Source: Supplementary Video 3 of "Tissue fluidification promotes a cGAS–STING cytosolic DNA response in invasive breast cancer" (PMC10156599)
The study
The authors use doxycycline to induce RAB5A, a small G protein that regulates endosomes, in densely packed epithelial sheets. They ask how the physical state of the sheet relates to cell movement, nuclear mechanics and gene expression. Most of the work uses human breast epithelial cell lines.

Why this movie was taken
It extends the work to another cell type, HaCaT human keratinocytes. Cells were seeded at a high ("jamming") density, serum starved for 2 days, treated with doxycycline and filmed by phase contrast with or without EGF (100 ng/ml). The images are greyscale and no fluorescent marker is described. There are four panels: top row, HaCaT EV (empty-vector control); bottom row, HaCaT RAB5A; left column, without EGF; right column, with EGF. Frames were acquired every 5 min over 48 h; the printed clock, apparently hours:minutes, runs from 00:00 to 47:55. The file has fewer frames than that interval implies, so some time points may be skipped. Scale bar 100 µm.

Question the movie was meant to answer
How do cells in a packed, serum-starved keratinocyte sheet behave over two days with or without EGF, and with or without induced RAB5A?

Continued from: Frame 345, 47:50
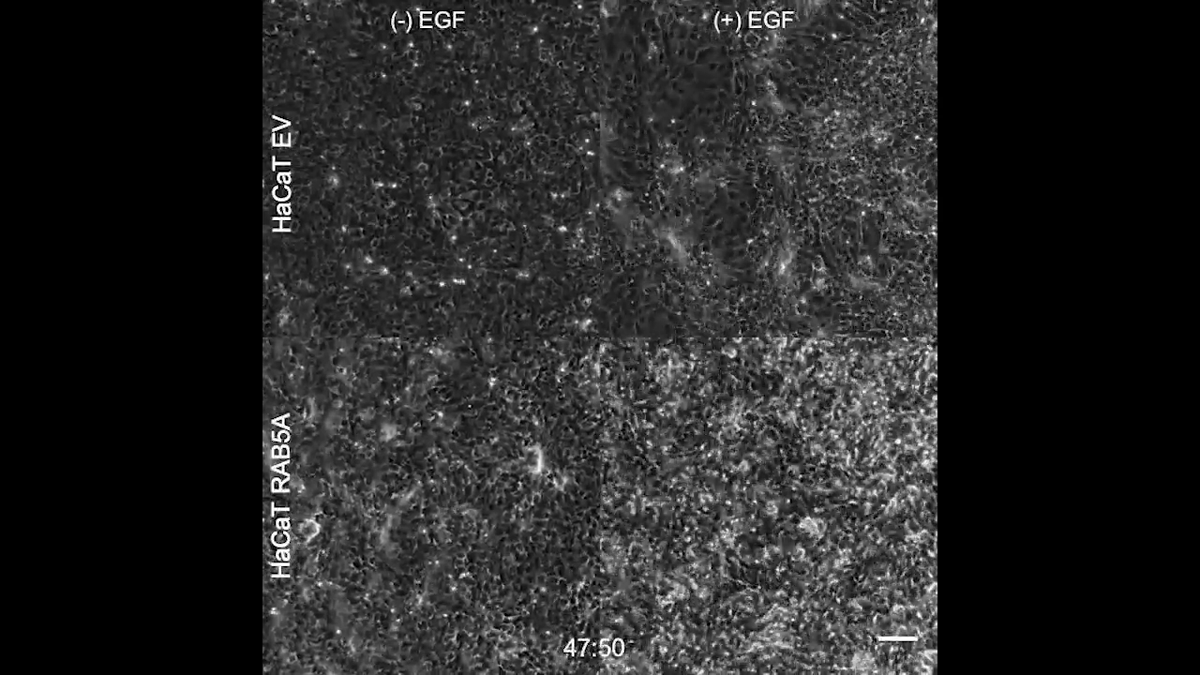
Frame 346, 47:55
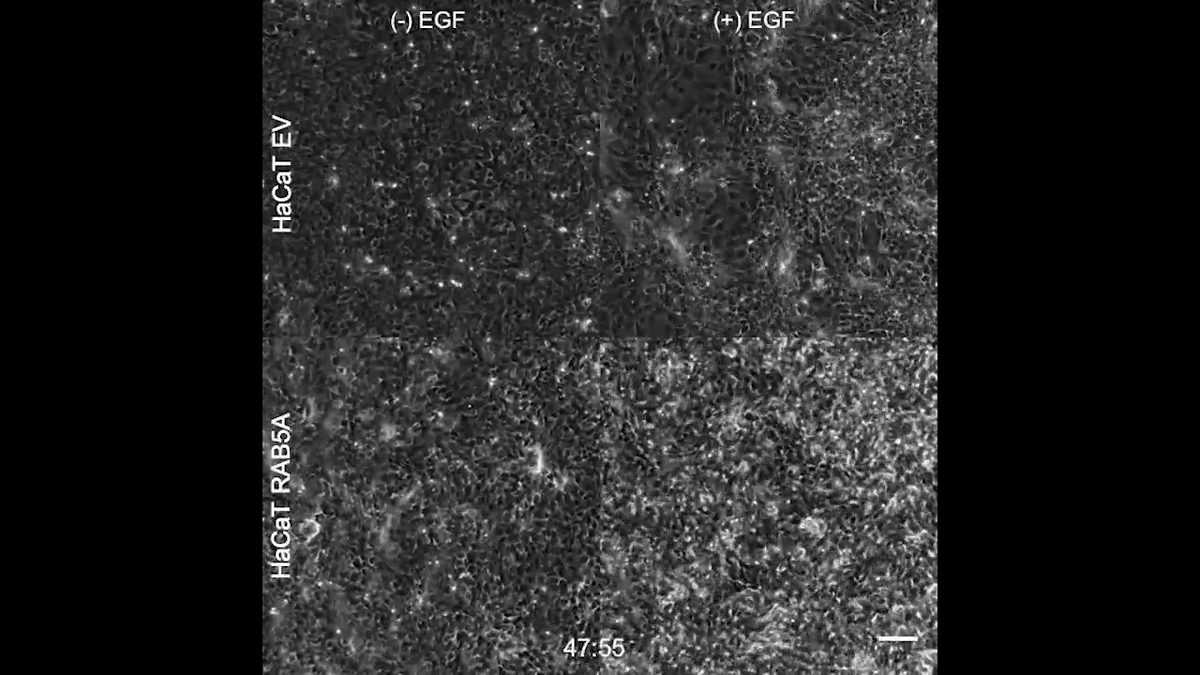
The keratinocytes do not visibly reorganise in these last five minutes. In the RAB5A sheet with EGF, the compact focus and the short, mixed patches around it keep their places and orientations, with only flicker-sized changes in texture. This is expected if the earlier turnover is carried by crawling and junction remodelling. Even at the control sheet's peak rate of about 35-38 µm/h, cells would advance only some 3 µm in this time, and at the RAB5A sheet's recent 8-10 µm/h less than 1 µm. Stillness here therefore does not show that the sheet has jammed.

The EGF-treated control keeps its bright crests and large, flat-looking cells, and both sheets without EGF keep their packing and bright foci. The movie thus ends with the four states still distinct. Both EGF sheets are past their fastest phase, but whether they are settling back into a jammed state, differentiating or simply crowding cannot be told from phase contrast, and one field per condition needs replicates.

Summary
Junctions couple HaCaT keratinocytes into a confluent sheet, so packed cells move only when neighbours yield or travel too. EGF supplies the drive to migrate, and RAB5A probably changes how that signal and the junctions turn over. All four sheets start packed at 00:00. Without EGF, both largely keep their packing to 47:55, moving about 1-2 µm/h in the control and 1-5 µm/h with RAB5A.

With EGF alone, the control sheet begins to drift together at about 09:00, passes 20 µm/h near 14:00 and peaks at about 35-38 µm/h between 23:00 and 31:00, when nearly the whole field shares one heading. It then slows, and from about 37:00 loses that heading; by 41:40 bright ridges lie beside zones of large, outlined cells.

RAB5A plus EGF starts about five hours earlier. Borders sharpen from about 03:00, and by 08:00-14:00 elongated cells stream at 25-28 µm/h in curved currents hundreds of micrometres across. The streams then shorten, speed falls to about 12 µm/h by 30:00 and 8-10 µm/h at the end, and only short, turning patches remain.

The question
The movie answers much of it for these fields. Packed sheets without EGF stay packed with or without RAB5A (00:00, 30:20, 47:55). EGF alone is enough for long-range, uniform flow (12:10-36:30). Adding RAB5A to EGF brings movement forward but gives swirling, less persistent flow that fades sooner (09:00-24:15, then 30:20). RAB5A therefore modifies the EGF response but does not replace EGF.

Neighbour exchange remains unresolved because individual cells could not be followed. There is one field per condition, the EGF sheets already differed at 00:00, and no frame reports RAB5A level or EGFR signalling.

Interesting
1. The EGF-treated control separates into bright ridges and large-cell zones (41:40, 47:55). Between 36:30 and 41:40 the motion spreads the large-cell zone by about 4-6% per hour and gathers cells on the far flank at about 5-8% per hour, so uneven flow probably stretches some cells and crowds others. Stratification could also contribute. Z-stacks, nuclear labels and involucrin staining would distinguish these.

2. RAB5A plus EGF moves first but slows while the control is still speeding up (about 18:00-30:00), as its cells become much more phase-bright and irregular. Earlier crowding or division, faster EGFR downregulation, looser junctions or cell death could explain this. I am confident of the slowing, not its cause; focus may affect brightness. Cell counts, a viability dye, E-cadherin imaging, a time course of surface EGFR and phospho-ERK, and fresh EGF at 24 h would test it.

3. In RAB5A cells without EGF, the layer draws in toward a cluster of loose bodies from about 28:30, then from about 32:00 reverses, with cells on one side pulled at up to 8 µm/h toward an older bright focus some 300 µm away. The control shows nothing comparable. Competing contractile foci or extrusion sites are likely; RAB5A may make the layer more yielding without starting flow. Confidence in the movement is good, in a RAB5A effect low. Myosin and active caspase-3 imaging, a blebbistatin test and replicates would help.

